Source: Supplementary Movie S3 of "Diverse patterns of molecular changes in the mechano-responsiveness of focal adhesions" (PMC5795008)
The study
The authors image four focal adhesion proteins together in live rat embryonic fibroblasts (REF52) while contractility is reversibly perturbed with the ROCK inhibitor Y-27632 (100 µM). Cells co-express TDmKate2-zyxin, mCitrine-FAK, TDmTFP-vinculin and TDmTagBFP-paxillin.

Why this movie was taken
It is one of five movies (S1–S5) of compositional imaging, apparently one cell each. It is a processed confocal time-lapse, not raw fluorescence: pixels are clustered by the relative levels of the four proteins, and each colour marks one of seven compositional signatures (A–G), not a single protein or its brightness. The colour key is not in the movie; pixels below threshold are black. Single panel; 77 frames, about 2 min apart, clock 00:00 to 02:32 (h:min). The top-right label gives the treatment stage, from "Untreated" to "2nd Washout"; the design is two cycles of inhibitor addition and washout. Scale bar probably 10 µm, as in the related figure.

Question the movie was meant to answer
Does the molecular composition of focal adhesions change when ROCK is inhibited and the inhibitor is washed out, and does this depend on where they are in the cell?

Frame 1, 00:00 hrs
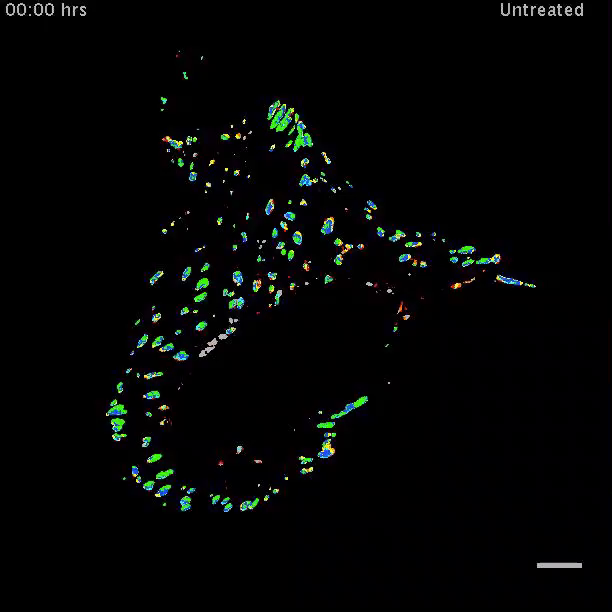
This fibroblast grips its substrate through focal adhesions, plaques in which integrins bind the matrix outside and, through layered adaptors, actin stress fibres inside. Of the four tagged proteins, paxillin and FAK are known to work mainly in signalling near the integrin tails, vinculin reinforces the link to actin, and zyxin joins where actin is under tension. ROCK keeps myosin II active, partly by restraining myosin phosphatase, and the resulting pull helps adhesions grow and mature. Y-27632 will remove much of that pull, and washout should restore it, testing whether the protein mix follows tension and whether location matters.

Before treatment, the cell holds many separate adhesions, consistent with intact contractility. Elongated plaques line much of the periphery, cluster at one protruding corner and extend to the tip of a tapered arm, while others lie farther inside. Two signatures make up most large plaques, often side by side within one, so a single adhesion is not molecularly uniform. Other signatures occupy plaque rims and small inner adhesions, and one is concentrated in a string of patches bordering the large adhesion-poor area. Composition therefore already varies with place, perhaps reflecting adhesion age or local tension. Without the key, I cannot say which proteins dominate each signature, and rim pixels, where signal is weak, may be less reliably classified.

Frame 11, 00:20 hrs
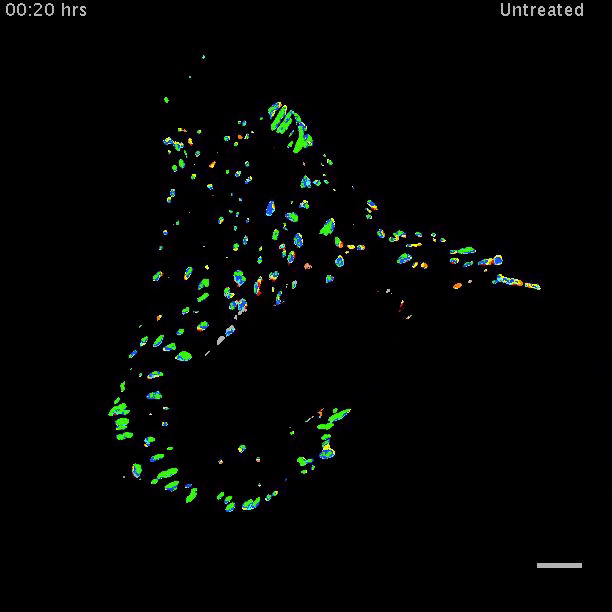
The untreated cell is remodelling its grip locally while holding its overall footprint: most plaques stay within about a micrometre of where they were, and the seven-signature pattern persists. Turnover is clearest beside the adhesion-poor area. The long plaque at the end of the lower lobe shortens from its outer end, mostly within the first 10 minutes, and several faint patches between it and the tapered arm vanish. Disassembly and local edge retraction would explain this, though the cell edge itself is not visible. The string of patches with its own signature also shrinks steadily from one end.

Composition shifts within plaques that remain. Several along the lower and outer margin become more uniformly one of the two main signatures, whereas the plaque at the arm's tip gains other signatures from about 10 minutes, then partly loses them. Adhesion proteins are known to exchange within seconds to minutes, so some shifts may be normal exchange, or noise at signature boundaries. Any inhibitor effect must exceed this baseline.

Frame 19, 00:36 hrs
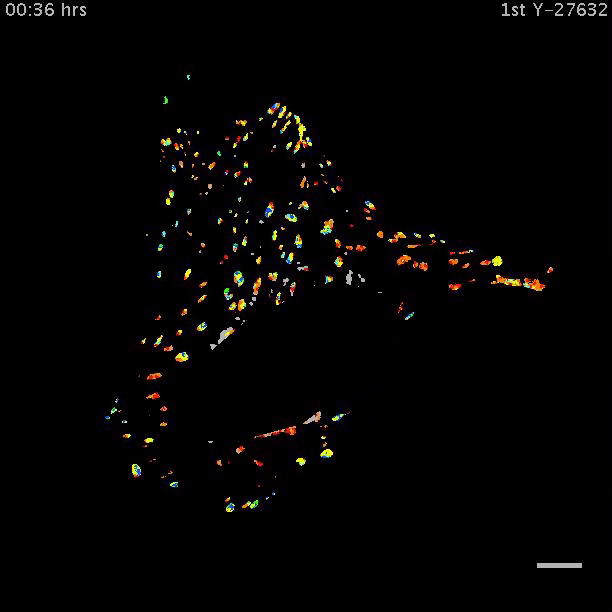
The fibroblast's adhesions are losing protein and changing composition together, as expected if ROCK inhibition lets myosin tension collapse. The two main signatures cover 57% of labelled area at 00:28, 46% at 00:30, 22% at 00:34 and 15% at 00:36, giving way to formerly minor ones. Before the inhibitor label, one main signature was already yielding to the other, so part of the earliest shift may be baseline drift. In HeLa cells given a lower dose, zyxin leaves first, then paxillin, with FAK and vinculin later (PMC3767655), so zyxin loss probably contributes, but without the key I cannot assign it.

Location matters more for survival than for timing: edge and interior lose the main signatures almost in step. Plaques along the lobe's outer margin lose over half their area between 00:30 and 00:36, while central ones lose under a fifth. The tapered arm and the lobe's inner row switch signature earliest but largely keep their area, and the protruding corner's plaques thin and convert. Several central plaques still hold some original signatures.

The lobe's inner streak appeared by 00:26, so the drug did not start it, and the string of patches has been regrowing since before treatment. At the arm's tip, adhesion extends outward by about 2 µm, probably through protrusion freed from contractile restraint.

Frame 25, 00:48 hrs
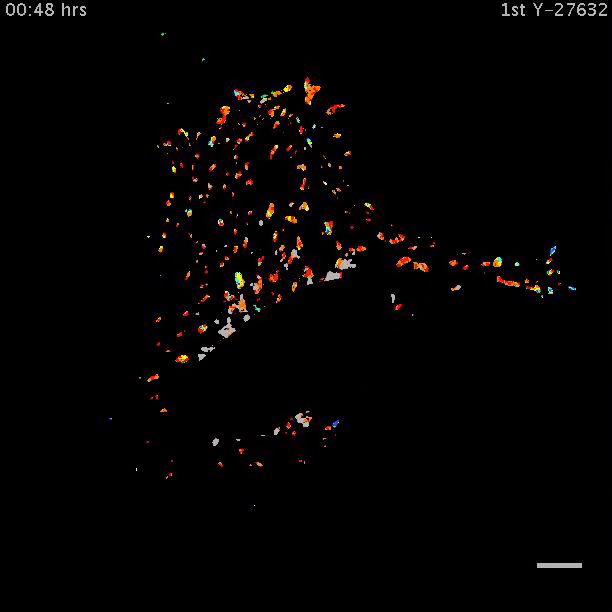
The fibroblast is completing its conversion to low-tension adhesions while beginning to spread. In central plaques an intermediate signature peaks around 00:38 and falls to about a tenth by 00:48, when two formerly minor signatures make up most of their area. This stepwise change suggests that the four proteins leave at different rates, as measured in HeLa cells under this drug (PMC3767655). A few central plaques resist longer, notably one near the adhesion-poor area.

Location now sets the fate of adhesions. The lobe's outer plaques nearly all disappear, leaving from 00:48 little more than one tiny spot in the second main signature, and the inner streak breaks up. This differs from HeLa, where central adhesions dissociate faster than peripheral ones. At the protruding corner, new adhesions or ruffles form outward from 00:42, making a broad arc 5 to 6 µm beyond the old plaques by 00:48. New adhesions at the arm's tip instead carry signatures the central plaques are losing. Both fit protrusion that needs little ROCK activity; in REF52 cells this drug is known to drive protrusion by lamellipodial actin networks (PMC4766498).

The signature bordering the adhesion-poor area spreads into irregular patches, which may be new adhesions, ruffles or thick cytoplasm whose fluorescence passes threshold.

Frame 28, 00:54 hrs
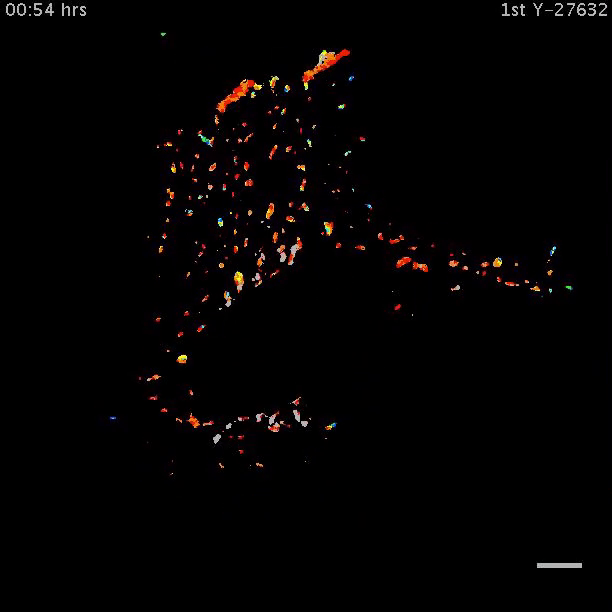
With tension still low, the fibroblast pushes its front outward at the protruding corner. Patches there give way to two broad bands, 12 to 13 µm long: one takes shape by 00:52, the other by 00:54 after advancing several micrometres. Both bands carry mainly the two signatures that now dominate the central plaques. Plaques bound to matrix should stay put, whereas these bands move outward or reshape within minutes. They are probably lamellipodial ruffles where membrane and cytosolic protein pile up, so signature alone does not identify an adhesion.

The patches with their own signature directly beside the adhesion-poor area persist to 00:52, then mostly vanish in one interval, while those along the lower lobe's inner margin enlarge. Such speed favours ruffling, but the whole cell loses about 15% of its labelled area in the same interval, so a focus shift may contribute and plaque turnover cannot be excluded.

Many central plaques and those along the arm hold position but shrink, while those on the main body's arm-facing side thin out. Low tension thus still permits anchorage, with losses continuing before any washout.

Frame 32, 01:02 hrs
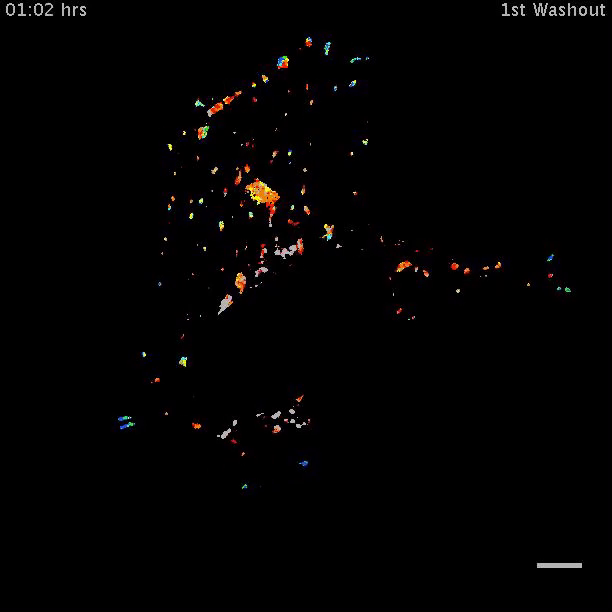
The fibroblast is starting to re-engage its contractile machinery as ROCK inhibition lifts, and the edge responds first. The washout label comes in at 01:00. At the lower lobe's outer margin a tiny spot in the second main signature had survived the inhibitor until 00:56; by 01:00 a pair of adhesions lies within about 2 µm of it, and by 01:02 they are longer. In REF52 cells, adhesions are known to re-form from such remnants after this drug is removed (PMC4766498). Elongation with gain of the first main signature fits returning myosin pull, though another spot at the lobe's end appeared by 00:58.

The corner's bands break up, one by 00:58 and the other mostly by 01:02, supporting the ruffle reading. Between them a third band, about 9 µm long, appears within one interval at 00:56, partly in the first main signature, and shrinks to about a third by 00:58. Because it forms under inhibitor, the first main signature alone cannot prove tension.

Many central and arm plaques vanish, beginning before washout, so renewed tension cannot explain all the loss; ongoing disassembly, or a focus shift during medium exchange, may contribute. A 7 µm central patch, preceded by irregular fragments at 01:00, forms too fast for a typical plaque and is probably a dorsal ruffle or thickened cytoplasm.

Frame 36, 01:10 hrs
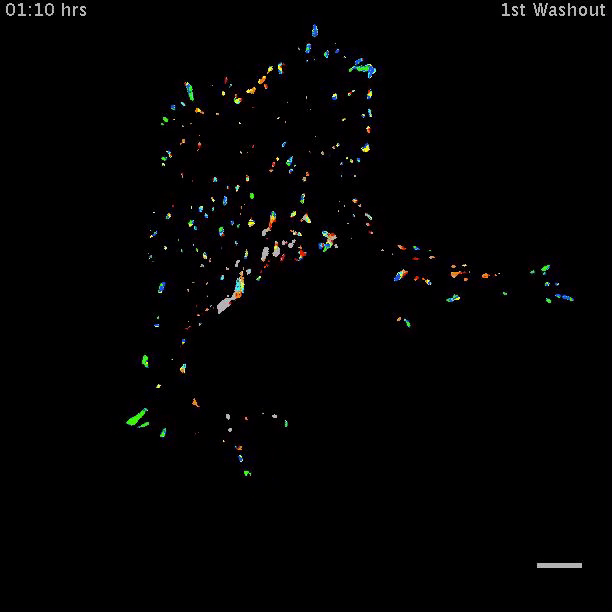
The fibroblast passes through its lowest adhesion content and then begins rebuilding under returning contractility, with the edge ahead of the interior. Labelled area keeps falling to a minimum at 01:06, about 40% below 01:02, then rises by half in the single interval to 01:08. Main signatures already make up 29% of edge adhesion area at 01:04 but only 9% inside; by 01:10 the interior has nearly caught up.

At the lower lobe's outer margin, the young pair merges by 01:06, then draws out into a 6 µm wedge pointing into the cell by 01:10. It goes from two signatures to over 90% one, as expected if a growing plaque matures along a tensioned actin bundle. Adhesions with signatures scarce under inhibitor also appear at the protruding corner and the arm's tip, and a row lines the arm-facing margin by 01:08.

Many small central adhesions convert or reappear together at 01:08, so recovery may combine reassembly with a focus shift after medium exchange. Larger inner plaques convert only partly, mid-arm ones largely keep low-tension signatures, and the signature bordering the adhesion-poor area persists. Location thus probably shapes recovery as well as loss. The central patch fragments by 01:04 and is gone by 01:06, supporting a transient ruffle or thickened cytoplasm.

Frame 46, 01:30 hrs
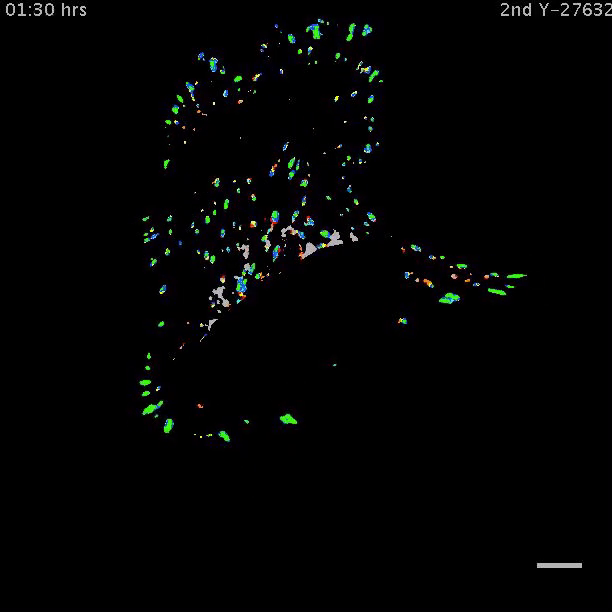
The fibroblast largely regains its contractile adhesion composition before the second inhibitor dose, so the first conversion was mostly reversible, but its adhesions cover only about two thirds of their pre-drug area. By 01:20 many small central adhesions have enlarged and returned to the two main signatures. One of these signatures fills the plaques along the lower lobe and at the arm's tip, while mid-arm plaques still keep low-tension signatures, so recovery remains regional.

Renewed pull also probably reshapes the cell. Elongated plaques at the arm's tip lie along the arm, and the outermost adhesions shift inward by about 10 µm by 01:30, mostly after 01:22. The lower lobe's far end also draws in by several micrometres. Sliding and replacement could both contribute. The protruding corner meanwhile gains adhesions outward, so contraction and protrusion coexist.

The lobe's outer-margin wedge stops growing but persists, moving inward by about 3 µm by 01:22 while keeping the first main signature, as expected for a mature plaque sliding under stress-fibre pull. Short, separate plaques join it in a row along the margin by 01:20. The signature bordering the adhesion-poor area expands into irregular patches, possibly ruffles or thick cytoplasm. At 01:30, newly labelled as inhibitor, composition is not yet clearly reversed.

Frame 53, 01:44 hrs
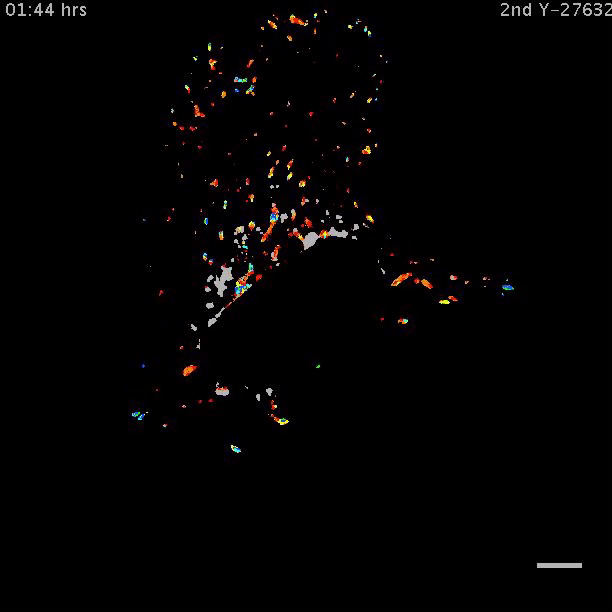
ROCK inhibition again strips the fibroblast's adhesions, and composition changes in a sequence like the first cycle's. By 01:34 the main signature is giving way to the second one in many plaques. Intermediates spread by 01:36, and the low-tension pair dominates central adhesions by 01:44. This repeated order strengthens the idea that the proteins leave at different rates as myosin tension falls, rather than all being lost together.

Location again shapes fate. The lower lobe's outer plaques shrink and mostly disappear by 01:40, and the arm's tip keeps little more than one small plaque with the second main signature. Central plaques more often survive and convert, while the one near the adhesion-poor area resists again. At the protruding corner, converted patches lie slightly farther out, without the earlier broad bands.

A low-tension plaque inside the lobe and another near the arm's base appear together at 01:34, then stay put; a focus shift may have revealed them. Several patches bordering the adhesion-poor area persist throughout, favouring thick cytoplasm over my ruffle suggestion there.

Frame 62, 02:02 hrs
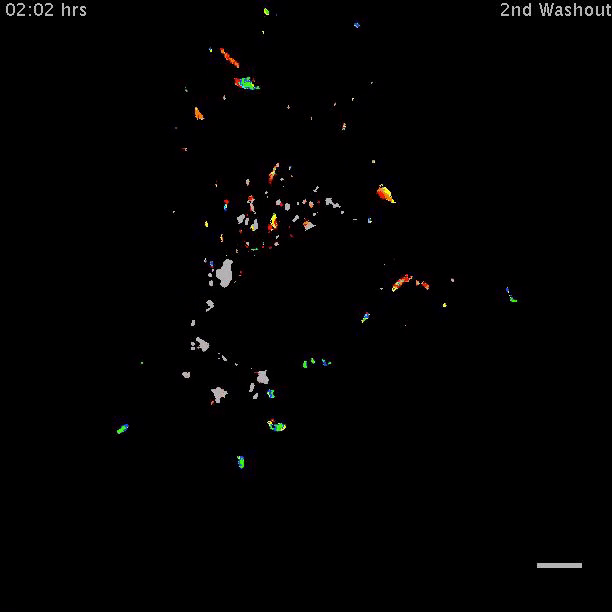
The fibroblast is regaining contractile composition at its edge while the interior keeps losing adhesions. Still under inhibitor, the lobe's outermost adhesions shift or re-form outward and by 01:52 largely carry the second main signature. Residual tension from MLCK, which is known to support peripheral stress fibres in other fibroblasts (PMC5694213), could explain this. However, HeLa adhesions formed at the periphery under this drug resemble untreated ones except for lacking zyxin and VASP (PMC3767655), so this signature may instead mark tension-poor young adhesions. By 02:02, after the washout label at 01:58, the lobe's plaque is mostly in the first main signature, and the arm's tip shifts partly the same way. Main signatures now make up 36% of edge adhesion area but only 1% inside.

New adhesions with main signatures appear at 01:58 between lobe and arm. A plaque behind the protruding corner, already partly in main signatures before washout, enlarges. Mid-arm plaques remain low-tension. A 4 µm wedge on the arm-facing margin emerges within one interval, still in intermediate signatures.

Many small adhesions disappear by 01:56, before washout. The resistant plaque and neighbouring patches vanish in the single interval to 01:58, when the cell loses about a quarter of its labelled area, so a focus shift during medium exchange probably contributes. Surviving patches partly encircle the adhesion-poor area, favouring thick perinuclear cytoplasm.

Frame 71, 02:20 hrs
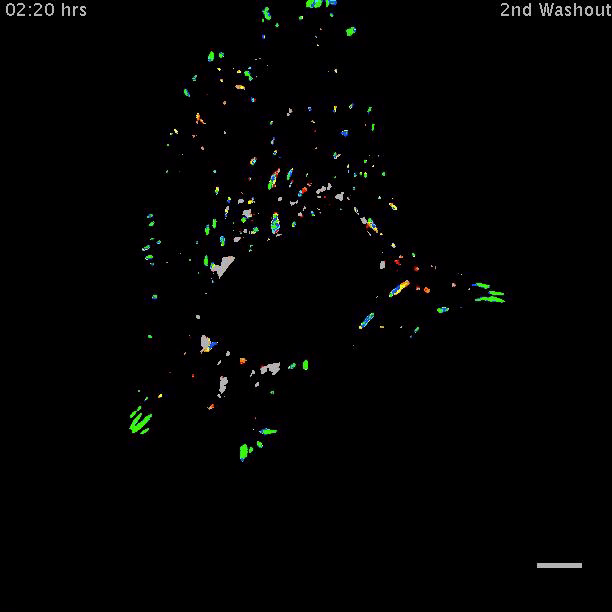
The fibroblast is regaining contractile adhesion composition widely, with the interior following the edge: main signatures rise from almost none to about half of interior adhesion area by 02:20, against about 70% at the edge. A persistent central plaque passes from the low-tension pair through an intermediate signature, which peaks at 02:06, to a mixture of both main signatures by 02:10; the second leads at 02:12 and the first at 02:20. This broadly reverses the order of loss, suggesting that the proteins return in sequence as myosin pull recovers, although the two main signatures alternate rather than following one clean order. Numerous small adhesions appear between 02:04 and 02:12, many converting afterwards.

Mature plaques form fastest at the extremities. The lobe's outermost plaque is joined by neighbours from 02:04, becoming a parallel cluster almost entirely in the first main signature. Similar plaques form along the arm's tip, and by 02:18 others lie at the protruding front, which has reached the edge of the field. The lobe and arm-tip groups shift inward about 3 µm after 02:12, probably pulled by stress fibres.

The main mid-arm plaque converts only at its end nearer the adhesion-poor area, so its recovery is delayed and still partial. The arm-facing wedge vanished by 02:04, so it was probably a ruffle. The plaque behind the protruding corner breaks up by 02:12, so conversion did not guarantee stability.

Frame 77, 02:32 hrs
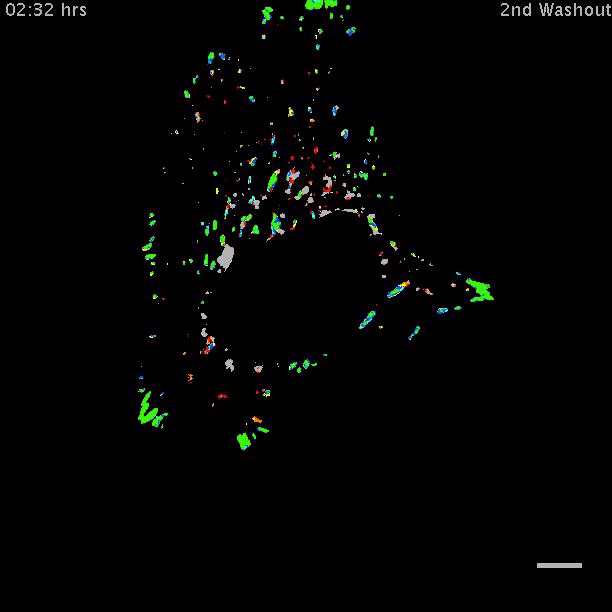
The fibroblast ends the movie with renewed myosin pull most evident at its extremities. Plaques at the lobe's outer end and the arm's tip remain almost entirely in the first main signature, enlarge and join, while creeping inward about 3 µm over 12 minutes. Because this movement is gradual, sliding under stress-fibre tension, or loss at the outer end with growth at the inner end, is likelier than wholesale replacement. At the protruding front, large plaques in the same signature hold their place at the edge of the field.

Inside, recovery is uneven. Two large central plaques and the row along the outer margin shift further to the first main signature, and the main mid-arm plaque loses more of its low-tension end without fully converting. The main signatures' share of interior adhesion area nevertheless stays near half, because small low-tension spots gather from 02:28 between the large central plaques and the arm-facing side, then extend toward the front. These may be young adhesions, ruffles or thick cytoplasm. Two adhesions at the protruding side also slip back to the second signature. The signature bordering the adhesion-poor area now forms a thin arc and string along its rim, supporting perinuclear cytoplasm.

Over two cycles, composition follows ROCK activity largely reversibly, but location affects how soon and how fully it recovers.

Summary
Focal adhesions couple matrix-bound integrins to actin, and myosin II pull, sustained partly by ROCK, helps them grow and mature. Before treatment (00:00–00:28), this fibroblast held many elongated plaques, mostly in two main signatures. After Y-27632 (00:30), plaques shrank and shifted through intermediates to a low-tension pair of signatures by 00:48. The lobe's outer plaques nearly all vanished, many central ones survived converted, and the protruding corner advanced, partly through probable ruffles.

After washout (01:00), adhesion area fell further to a minimum at 01:06, then rebounded. Young edge adhesions first carried the main signatures, and many central adhesions regained them by 01:20. The second dose repeated the conversion from 01:34 to 01:44. By 02:02, after the second washout (01:58), edge adhesions were returning to the first main signature, with central ones following by 02:20. At 02:32 large, almost uniform plaques anchor the lobe's end, arm's tip and protruding front. This fits tension-dependent protein exchange, though tension was not measured.

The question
This movie answers it partly. Composition clearly changes with ROCK inhibition and largely reverses: the two main signatures cover about 57% of labelled area at 00:28, 4% at 00:48, 54% at 01:30, 7% at 01:44 and 46% at 02:32. The four companion cells also lose and regain these signatures with each treatment cycle, so slow drift is an unlikely cause. Location affects survival and recovery more than the timing of loss. Edge and interior convert almost together, but the lobe's outer plaques are lost while central ones persist. Edge adhesions recover first (29% against 9% main signatures at 01:04, 36% against 1% at 02:02), and the main mid-arm plaque is still only partly converted at 02:32. Without the key, the movie cannot show which proteins change. No vehicle control, abrupt whole-cell losses that may be focus shifts (00:54, 01:58) and probable non-adhesion patches limit the location claim. At this dose, off-target kinase inhibition is also possible.

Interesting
First, composition recovers but layout does not. By 02:32 the lobe has few outer plaques and its end has drawn in over 10 µm, while the front has advanced about 20 µm to the edge of the field (if the bar is 10 µm). In other REF52 cells, edges retract at once after this drug is removed and adhesion density stays below its starting level (PMC4766498); here the lobe and arm retract while the front keeps its gain. Transient inhibition may reset polarity. The displacement is clear, its cause uncertain; compare vehicle-treated cells and track their edges.

Second, a persistent central plaque recovers through an intermediate signature (peak 02:06) to the main ones (02:10–02:20), broadly reversing the loss. In HeLa cells the drug releases zyxin first, then paxillin, then FAK and vinculin (PMC3767655), so signatures may record a tension-dependent sequence. I am moderately confident; the main signatures alternate, and mixing at signature boundaries could mimic steps. Use unclustered intensities with traction-force measurements and graded inhibitor doses.

Third, some edge structures carry main signatures under inhibitor: adhesions at the arm's tip (00:48) and the lobe's end (01:52), and a brief band at the front (00:56). MLCK, which supports peripheral stress fibres in other fibroblasts (PMC5694213), may sustain local myosin. Alternatively, these may be young adhesions lacking zyxin, as found at the periphery of inhibited HeLa cells (PMC3767655). The pattern is visible, the mechanism a guess; read zyxin intensity in these adhesions, add MLCK inhibitors or blebbistatin, and image phosphorylated myosin.

